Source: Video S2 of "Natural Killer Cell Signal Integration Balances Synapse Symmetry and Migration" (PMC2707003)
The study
The authors place human NK cells on target cells, or on glass coated with antibodies or ligands for chosen receptors, and image them live to test how signals from the activating receptor NKG2D, the integrin LFA-1 and the inhibitory receptor NKG2A affect cell shape, actin and movement.

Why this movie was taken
It is the activating-receptor-only condition in a set of movies of different antibody coatings. A cell of the human NK line NKL, stably transfected with YFP-actin, is on a glass slide coated with antibody against NKG2D only. The single greyscale panel shows YFP-actin by TIRF microscopy (100x objective), which detects fluorescence only close to the glass, so brightness reflects actin near the coated surface. The printed clock runs from 0 to 358 s over 359 frames, about 1 s apart; a smaller, partly hidden time label is also present. How clock zero relates to first contact with the glass is not stated. Playback 15x. Scale bar 5 µm.

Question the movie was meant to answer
How is actin distributed at the cell-glass contact when only NKG2D is engaged, and how do its distribution and the contact's shape and size change over time?

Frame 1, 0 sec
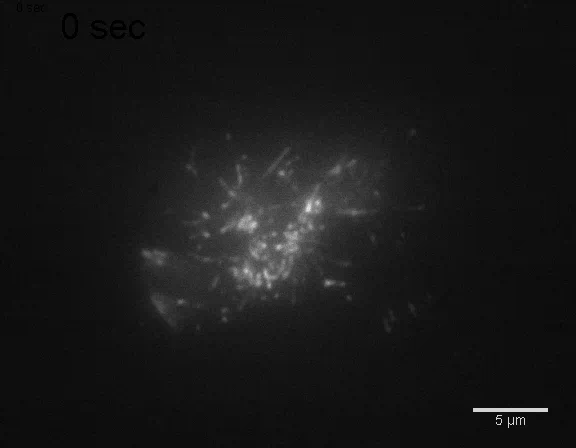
An NK cell decides whether to kill by summing receptor signals where it touches another cell. NKG2D, an activating receptor, pairs with the adaptor DAP10, which in other work recruits PI3K and Grb2–Vav1. That route can switch on Rac, WASP-family proteins and Arp2/3, which build branched actin and push the membrane outward. The integrin LFA-1 normally adds firm adhesion and a link to actin. Here the antibody coat engages NKG2D alone, so the movie tests what actin structure this one receptor can organise and sustain, with YFP-actin reporting only filaments and monomers close to the glass.

At clock zero the NKL cell already touches the glass, but its actin is broken into separate structures rather than a continuous peripheral ring. Puncta and short curved segments crowd into a central zone about 6 µm across, probably small foci of polymerisation or tight membrane contact; TIRF alone cannot separate these. Around them, thin, straight, roughly radial bundles resemble filopodia or retraction fibres, and scattered spots reach out to a span of nearly 20 µm. Two broader patches at one edge may be small lamellipodia. The cell therefore seems attached through many local contacts, without a uniform spreading front; one frame cannot show whether it is extending or withdrawing.

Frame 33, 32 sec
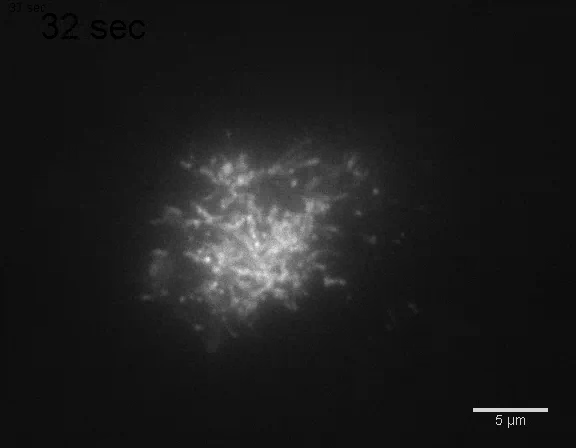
The NK cell turns its scattered actin foci into a dense meshwork under its centre, while its first attempt at spreading outward fails and a second begins beside it. The edge patch noted earlier as a possible lamellipodium behaves like one: it thins to an arc, advances roughly 2 µm in about 16 s and condenses into a bright spot, then loses its actin signal by 27 s. Either the protrusion retracted or its membrane lifted off the glass; the actin signal alone cannot tell which.

From about 16 s, and faster after 21 s, the central puncta and short segments multiply and merge into a branching network about 9 µm across. From about 22 s this network sends a new actin fan 1-2 µm toward the lower left, near the side that lost its protrusion. NKG2D signalling probably drives Arp2/3-dependent polymerisation here, though membrane settling closer to the glass would also raise the TIRF signal. Some outlying spots hold their positions, suggesting local anchorage. The contact is filling in mostly within its original span, still with no peripheral actin ring.

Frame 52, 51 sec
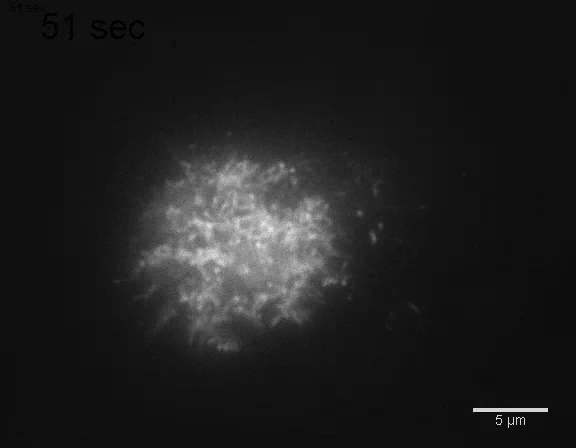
The NK cell now extends its actin meshwork across most of its footprint, and the separate islands become one contact. The dense region widens from about 9 to roughly 13 µm. Growth is lopsided: around 38–42 s network fills the gaps on the side that earlier looked sparse, and the outlying cluster joins the centre. A diffuse edge patch there, probably a small lamellipodium, brightens at about 42 s, then fades as branching actin occupies its place. By 51 s another small fan appears at a neighbouring edge. These brief local protrusions suggest that NKG2D triggers actin assembly in patches, without a coordinated advancing front.

The mesh rearranges within seconds, consistent with rapid filament turnover, while several isolated spots on the opposite side stay put and unjoined, probably as adhesions. Haze between the strands also rises, so membrane settling onto the antibody probably contributes alongside polymerisation. The outer span has barely grown, and actin still forms no peripheral ring.

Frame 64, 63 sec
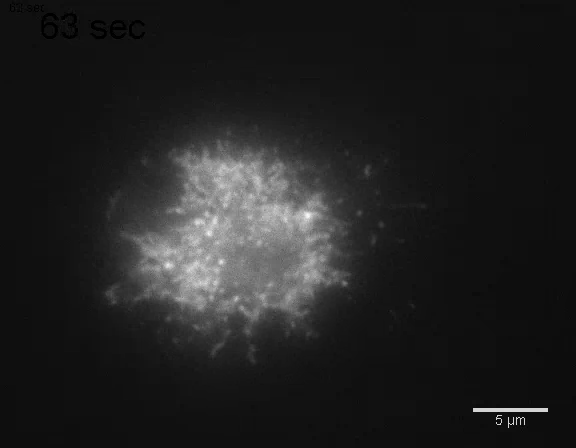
The NK cell starts to clear filamentous actin from part of its contact while the contact as a whole keeps spreading. From about 53-55 s, a smooth, dimmer zone opens off-centre and grows to roughly 4-5 µm across, with punctate network around it. Its remaining haze suggests that membrane stays near the glass while filaments disassemble or move outward. Slight membrane lifting could look similar: uneven membrane at NK synapses can mimic actin-poor areas in other work (PMC5835143). NKL cells on anti-NKG2D also keep a sparser central mesh inside a peripheral ring (PMC3172219), so this may be the start of that arrangement. A dense patch beside the zone peaks at about 55-57 s, then disperses into puncta, consistent with continued filament turnover.

The dense contact gains roughly a quarter to a third in area over these 12 s, so clearing and spreading run together. The margin stays uncoordinated. One thin process extends and fragments within about 8 s, and the small fan gives way to slender projections. One flank loses its mesh, leaving a notch, yet from 59 s a faint arc appears about 4 µm beyond it, possibly a new lamellipodial edge. Actin surrounding the clearing is not yet a peripheral ring.

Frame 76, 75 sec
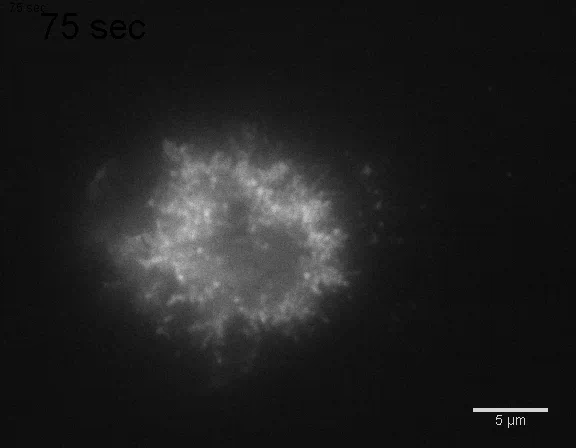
The NK cell turns its filled meshwork into a ragged actin annulus while it continues to spread slowly. The clearing grows from about 4-5 to 6-7 µm across, and from 67-69 s a second gap opens above it and merges with it, leaving a band of mesh roughly 2-4 µm wide. The densest part of the band shifts outward by about 1 µm, while the outer boundary advances by only about half that on average. Central loss therefore outpaces spreading, but the contact area still rises by nearly a fifth. Haze persists inside, which favours filament loss over complete membrane detachment. Probably, NKG2D-driven branching persists toward the rim while disassembly, perhaps by cofilin, wins centrally.

Small protrusions still act independently. At the lower edge, puncta become a fan by about 69 s, which thins to a faint sheet by 75 s, probably a lamellipodium that stalled or lifted. A faint arc beyond the notched flank now lies about 2 µm from the earlier one, either advancing or newly formed. The isolated spots on the opposite side mostly hold position but dim. The annulus is now nearly continuous, yet it lacks a smooth, coordinated leading edge.

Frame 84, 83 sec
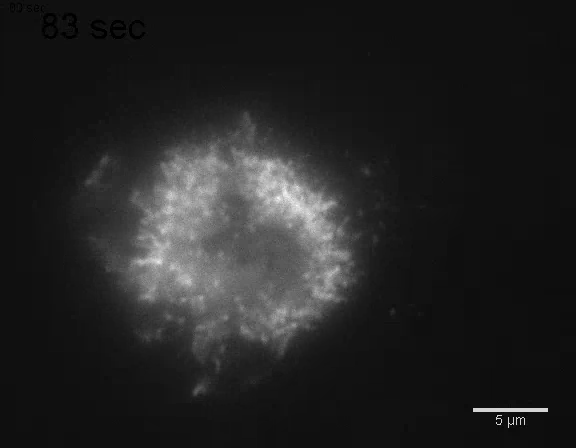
The NK cell consolidates its actin annulus into a rounder, more radially organised band and widens its contact by about 1 µm in 8 s. The band's densest zone moves outward by a similar distance on each side, so the ring now travels with the spreading margin as well as losing actin from within. Puncta left in the clearing at 75 s have mostly gone by 78-79 s, and a dim cleft runs from it toward the upper rim, almost splitting the band. Haze still fills the clearing, so filament loss remains the better explanation, although slight membrane lifting is possible. From about 78 s, short radial spikes comb the rim, and mesh fills part of the notched flank. Probably, Arp2/3-built network is now supplemented by bundled or formin-elongated filaments, but YFP-actin cannot distinguish these.

Some protrusions remain local: one upper process lengthens by about 1 µm, while below, a bright tip appears at 82 s, about 3 µm beyond the band, perhaps re-engaging the glass where the faint sheet was. The outlying arc brightens into a short bar but holds position, so it now looks more like a local anchorage than an advancing edge.

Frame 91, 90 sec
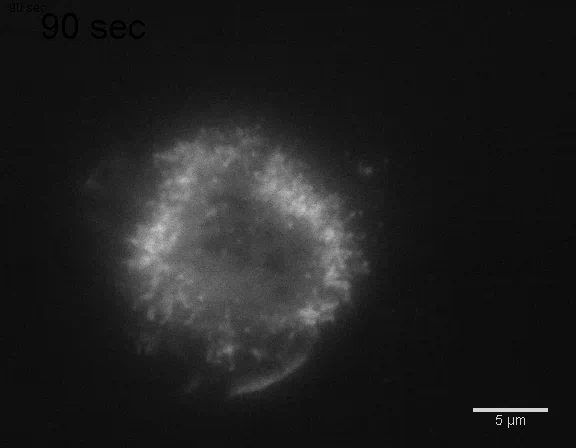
The NK cell keeps hollowing out its contact while building a smooth, continuous leading edge, its first lasting one since the early arc that failed. The clearing widens to about 8-9 µm, absorbing the cleft and inner mesh, and leaves a narrower band whose outer span gains about 1 µm. Haze and a few transient puncta remain inside, so membrane probably stays near the glass while filament loss outpaces assembly. The flank facing the fading outlying bar becomes denser at 86-89 s, showing that actin is still being redistributed around the rim.

At the lower edge, a thin line grows from the band at 84-85 s, lengthens to about 6 µm and bows outward by roughly 1 µm into an arc by 90 s. It is probably an Arp2/3-driven lamellipodial edge, though a ruffle touching the glass could look similar. Mesh behind it breaks into sparse puncta. The neighbouring bright tip fades rather than joining it, and the upper process also disappears, so smooth-edged protrusion is confined to this sector while the rest of the rim advances as a spiky band.

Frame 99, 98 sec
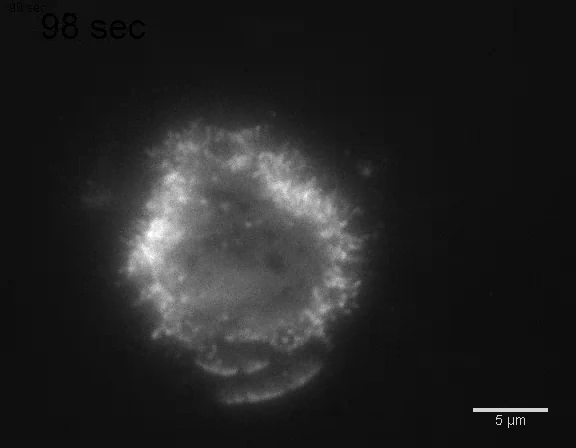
The NK cell closes the weak lower part of its actin annulus and stacks short leading edges beyond it, while its overall contact barely grows. The smooth arc moves outward by about 0.5-1 µm by 93-94 s, then stalls, extending slightly sideways. Its persistence at the glass favours a lamellipodium over a brief ruffle. Behind it, sparse puncta line up from about 93 s and fuse by 97-98 s into a second, scalloped arc. Probably, Arp2/3 nucleation sites are becoming aligned along the membrane, but separate patches still protrude independently.

Farther inward, new puncta join into a narrow band by 97-98 s, completing the annulus. The dim gaps between band and arcs suggest little filament there or membrane slightly off the glass.

The flank opposite the stationary outlying spot gains actin signal from about 94 s, probably through assembly or closer contact. The clearing stays near 9 µm with persistent haze, so hollowing has slowed and the ring is now being reinforced.

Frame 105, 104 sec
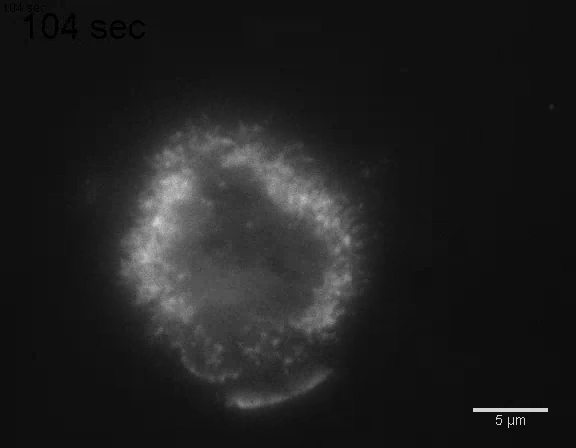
The NK cell dismantles the lower closure of its actin annulus within seconds, so the ring reinforcement inferred at 98 s was only temporary. From about 101 s the narrow band there breaks into separate puncta that scatter outward toward the arcs, and the clearing opens into this weak sector. The inner arc's left part bows out by about 0.5 µm and extends sideways, while its right part curls back and dissolves among the puncta. Probably, Arp2/3 assembly persists in patches at the advancing membrane while older network behind it disassembles.

The outer arc survives, lengthening sideways by under 1 µm with little outward gain, so this edge is sustained but almost stalled. The flanks keep a thick, dense band, whose lower ends now border the gap. The brightest flank patch evens out, although some general dimming could be bleaching. The outlying spot nearly vanishes by 104 s, suggesting a lost local contact. Overall span barely changes: actin is redistributing within the footprint.

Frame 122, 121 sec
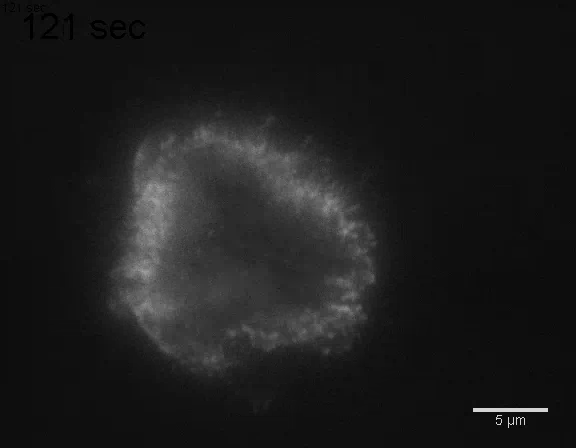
The NK cell abandons its lower leading edge and closes the annulus behind it, while the rest of its contact spreads outward. The outer arc, stalled at 104 s, widens and frays by 110-112 s, loses its right half by 115 s, and leaves only faint remnants by 118-121 s. Actin assembly there stopped or the membrane retracted or lifted; the movie does not report why.

As the arc fails, scattered puncta merge with an extension of the right flank, forming a lower band by 115-118 s about 3-4 µm inside the lost edge. This band is thin and notched, so closure may be temporary. Meanwhile the right flank, the upper-left shoulder and the lower-left margin each advance about 1 µm, the shoulder with a smooth rim suggesting a new lamellipodial edge. Actin features in most of the band drift outward over this interval rather than toward the centre, as expected if assembly at the rim carries the ring along with the spreading membrane. The clearing becomes angular and reaches about 10 µm across. Signal drops across ring and haze alike within about a second near 121 s, so focus or illumination explains that dimming better than filament loss.

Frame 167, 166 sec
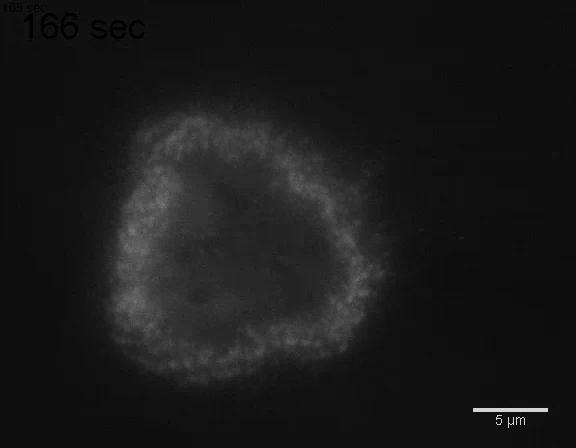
The NK cell turns its fragile annulus into a stable, self-renewing actin ring and finishes most of its spreading. The lower band thickens and joins the left flank by about 128 s, then stays closed through 166 s, so the caution at 121 s that closure might be temporary was not borne out. The last remnants of the abandoned arc below it are gone by about 131 s.

New edge still forms in sectors. A smooth bulge at the upper-left shoulder at 128 s and a thin arc outside the lower-left band at 136 s both give way to mesh within about 8 s, suggesting that local lamellipodia are absorbed into the ring; the lower-left margin ends roughly 1-1.5 µm farther out. Overall span gains about 1 µm, to roughly 18 µm, by 136 s and then holds, while the clearing reaches 11-12 µm.

Until about 165 s, actin features in the band still drift outward on average, more slowly than before. There is no sign of the steady inward flow described at T-cell synapses; other NK cells likewise show only brief outward assembly at the edge (PMC5835143). Probably, NKG2D-driven assembly at the rim is nearly balanced by disassembly along the ring's inner side. Ring and haze dim together, which may be bleaching.

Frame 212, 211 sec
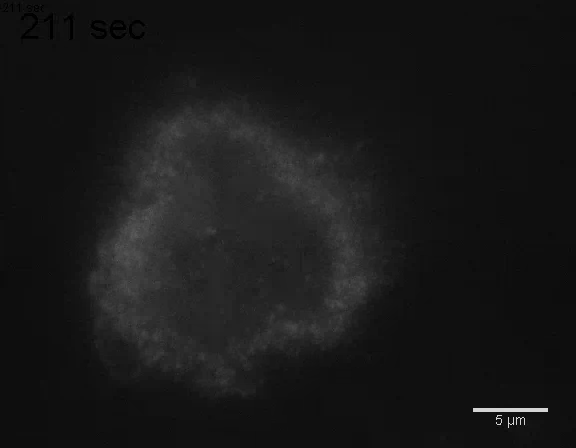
The NK cell maintains its actin ring around the cleared centre for another 45 s, but remodels it unevenly. The clearing stays near 12 µm, so hollowing has largely stopped, and the outward drift of actin in the band fades away. Most of the late change is on the left flank: by 204 s a shallow notch separates its dimmer upper part from the dense lower part, which bulges outward by about 1 µm by 211 s. A faint loop beyond the lower-left band and a blunt projection at the bottom are probably small lamellipodia. The right flank barely advances, so NKG2D still seems to support assembly in local sectors, without uniform expansion.

Small actin puncta in the clearing, already visible singly before this interval, become more numerous by 188 s, mostly toward the left flank. Many change within seconds, but at least two hold the same position throughout. The brief ones could be polymerisation foci, perhaps at endocytic sites; the fixed ones could be tight contacts, stable actin foci of the kind seen in other NK cells (PMC5835143), or specks on the glass. The cleared membrane therefore probably remains near the glass and can still assemble some actin. The ring dims and blurs gradually, so bleaching or focus may add to any filament loss.

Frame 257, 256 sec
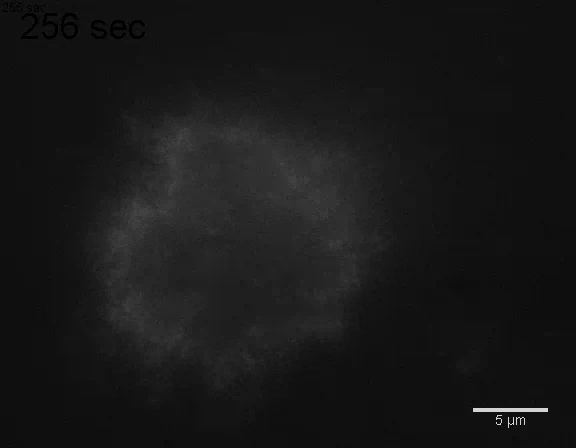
The NK cell keeps its ring-shaped contact without enlarging it, but its upper half passes through a transient brightening and its edge becomes less sustained. Between about 211 and 226-230 s, signal in the upper part of the clearing rises by about 60%, with the right rim and a diffuse glow beyond it, while the left rim stays level. It then falls back by about 242 s. Because the glow is soft, extends past the edge and spares one flank, it probably comes from cytoplasm or membrane shifting near the glass, or from uneven focus, rather than new filaments.

On the left flank, the bulge seen at 211 s gains about 0.5 µm by 216-221 s, gives it back by about 230 s and then holds, while the notch above it deepens by 256 s. The lower-left loop and bottom projection widen into faint rounded lobes by 234 s, then fragment and largely fade. They probably were thin lamellipodia that NKG2D signalling could start but the cell did not sustain.

Some puncta still come and go in the clearing; two stay in place. A diffuse patch several micrometres beyond the lower-right rim peaks around 234 s and shifts outward as it fades; whether it belongs to this cell is unclear. The ring blurs as it dims, so filament loss cannot be measured from brightness alone.

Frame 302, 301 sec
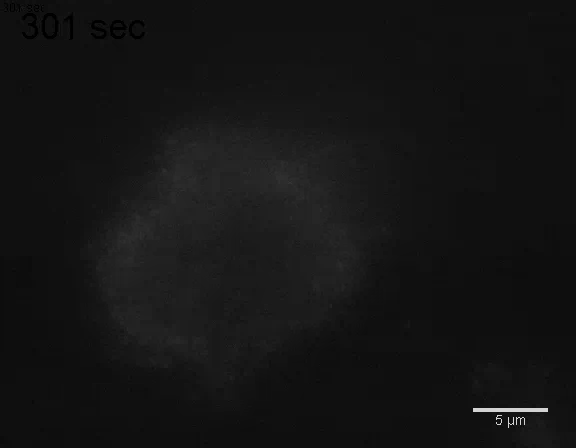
The NK cell holds a hollow contact to 301 s with no further spreading, so on this NKG2D-only surface the organisation lasts for minutes even as the actin signal weakens. The outer span stays near 18 µm, but the contact loses a little area as the upper-left and lower-right margins draw in by up to about 1 µm. The readable clearing narrows from about 11 to 9-10 µm, mainly because the upper band looks broader and softer.

Remodelling remains local. The notch on the left flank, deep at 256 s, becomes shallower from about 271-278 s as the margin on either side evens out, partly because the upper-left shoulder loses its outermost fringe. At the bottom, a pointed tip at 264 s rounds off by 278 s, then a blunt projection appears by about 290-294 s and is fainter at 301 s. Probably, brief Arp2/3-driven protrusions still start there without widening into a leading edge.

Rim and interior dim together, which fits bleaching; the blurring of the band fits defocus at least as well as filament loss. Faint patches well beyond the lower-right margin persist and multiply; their separation suggests another cell, though this is uncertain.

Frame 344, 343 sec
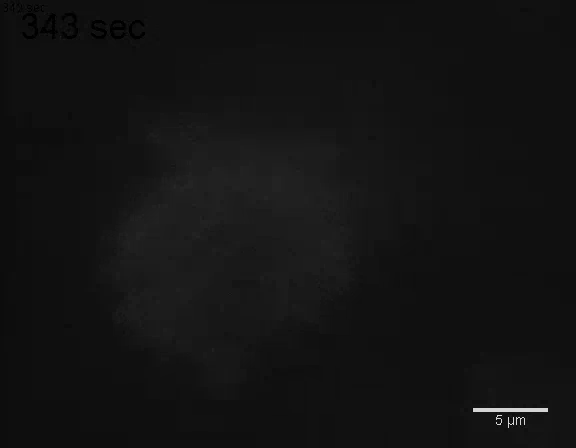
The NK cell draws its contact in slightly by 343 s, and the difference between actin-rich rim and cleared centre is now almost lost. The outer span stays near 17-18 µm, with the lower and left margins pulling in by at most about 1 µm. The upper band looks broader and more diffuse from about 322 s, leaving a less distinct clearing. Uniform bleaching would dim rim and centre in the same proportion, so the flattening needs something more: defocus, compression at this low signal, or actin redistributing inward. These frames do not separate them.

The margin still changes by sector. The notch below the upper-left shoulder deepens again by 329-343 s, leaving the shoulder as a small projection. The blunt bottom projection remains in nearly the same place throughout, so it probably holds a local attachment, perhaps through NKG2D-antibody binding, yet does not widen into a leading edge.

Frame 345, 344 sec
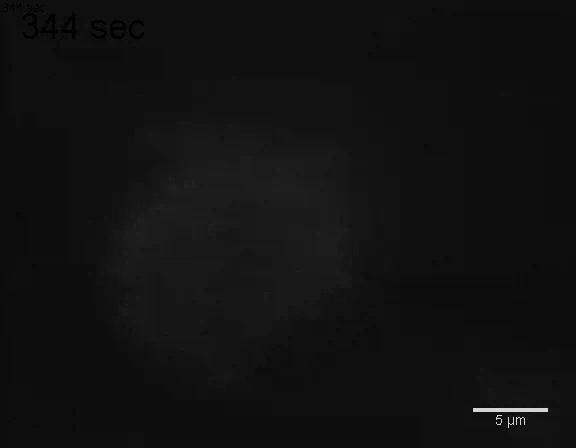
The NK cell shows no resolvable change in this one second: its contact still spans about 17-18 µm, with the notch below the upper-left shoulder and the blunt bottom projection both in place. That continuity suggests the cell remains attached through NKG2D-antibody binding and is neither spreading further nor rapidly withdrawing.

The left and right margins remain slightly brighter than parts of the interior, so some peripheral actin bias probably persists, but the clearing no longer has a readable boundary. The remaining YFP-actin signal is so weak that compression can create or erase small spots, so these cannot be read as new polymerisation foci or as actin refilling the centre. Whether the ring is still turning over, as its earlier remodelling implied, can no longer be judged here.

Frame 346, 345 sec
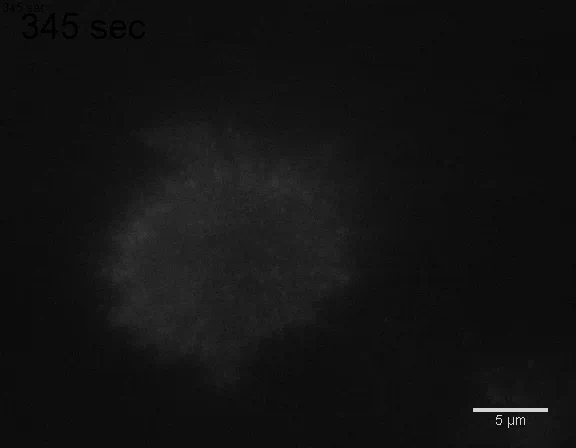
The NK cell keeps its position and outline at 345 s, but its YFP-actin signal almost doubles within one second. Left flank, upper band, right flank and centre all rise, and so do the separate patches beyond the lower-right margin, while fine texture returns. A polymerisation burst would not act at once on every part of this contact and on structures beyond it, so an adjustment of focus, TIRF depth or illumination is the likely cause, together with a cleaner image from compression. The rise is greatest on the left flank and smallest on the right, so the adjustment may not be even across the field.

With the better signal, peripheral actin is again discernible along the left flank and across the upper band, around a slightly dimmer centre whose soft boundary cannot be measured reliably. The cell still spans about 17-18 µm, with the notch under the upper-left shoulder and the bottom projection in place. NKG2D engagement thus still appears to hold a weak, uneven ring, strongest on the left flank, with no visible spreading or detachment. Whether its filaments are still turning over cannot be judged from this step.

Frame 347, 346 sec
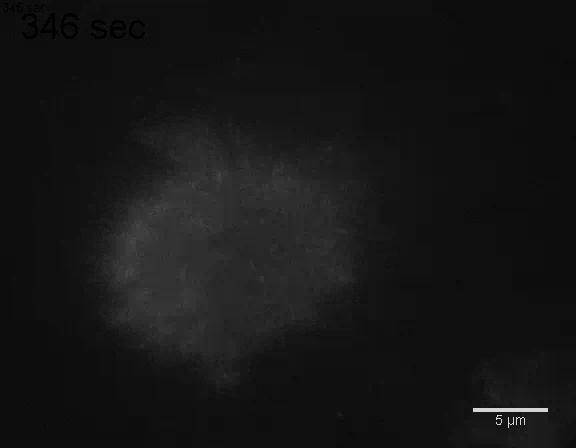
The NK cell shows no structural change in this second: its contact still spans about 17-18 µm, with the notch under the upper-left shoulder and the bottom projection unmoved. YFP-actin signal rises again by about half, across rim, cleared centre and surrounding haze together, and the separate patches beyond the lower-right margin brighten too, leaving the cell nearly three times brighter than at 344 s. New polymerisation under this cell would not raise all of these at once, so a continuing change in focus, TIRF depth or illumination is the likelier cause. Brightness before and after this step therefore cannot be compared as actin content.

The left flank remains the most actin-rich sector, so the uneven ring noted at 345 s probably persists. Yet even with this stronger signal the centre is only slightly dimmer than most of the rim, and the left half of the interior is nearly filled. The weak contrast is therefore not only a matter of low signal; either actin or cytoplasm now fills more of the centre, or the TIRF field reaches deeper. A few faint specks in the centre are too close to the noise to count as new actin foci. NKG2D engagement still appears to hold the contact without spreading or detachment.

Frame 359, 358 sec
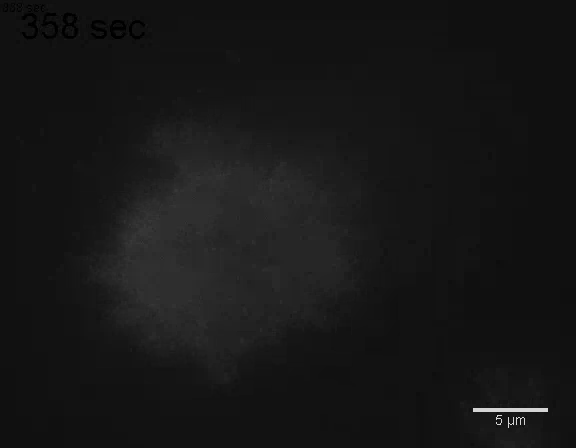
The NK cell ends the movie still attached over about 17 µm, with small changes at its margin and no renewed spreading. The notch beneath the upper-left shoulder deepens slightly as the shoulder's outer fringe fades, while the left flank tapers into a faint point about 1 µm long by 356-358 s. These could be local retraction and protrusion, but both are close to the detection limit. The bottom projection persists, supporting a local anchorage.

The whole cell and the patches beyond it fade by a quarter or more in 12 s, so bleaching or defocus contributes. The left flank loses its brighter patch, leaving rim and centre almost equal; the ring has flattened, but it cannot be shown to have disassembled.

Across the movie, NKG2D engagement alone was accompanied by scattered actin becoming a mesh, then a hollow ring that moved outward as the dense contact spread about threefold in area between 51 and 136 s, held for minutes, and drew in slightly at the end. Smooth leading edges stayed local and short-lived. In other work NKL cells on anti-NKG2D also form a peripheral actin ring without LFA-1 (PMC3172219), so missing integrin signals need not explain its irregular edge.

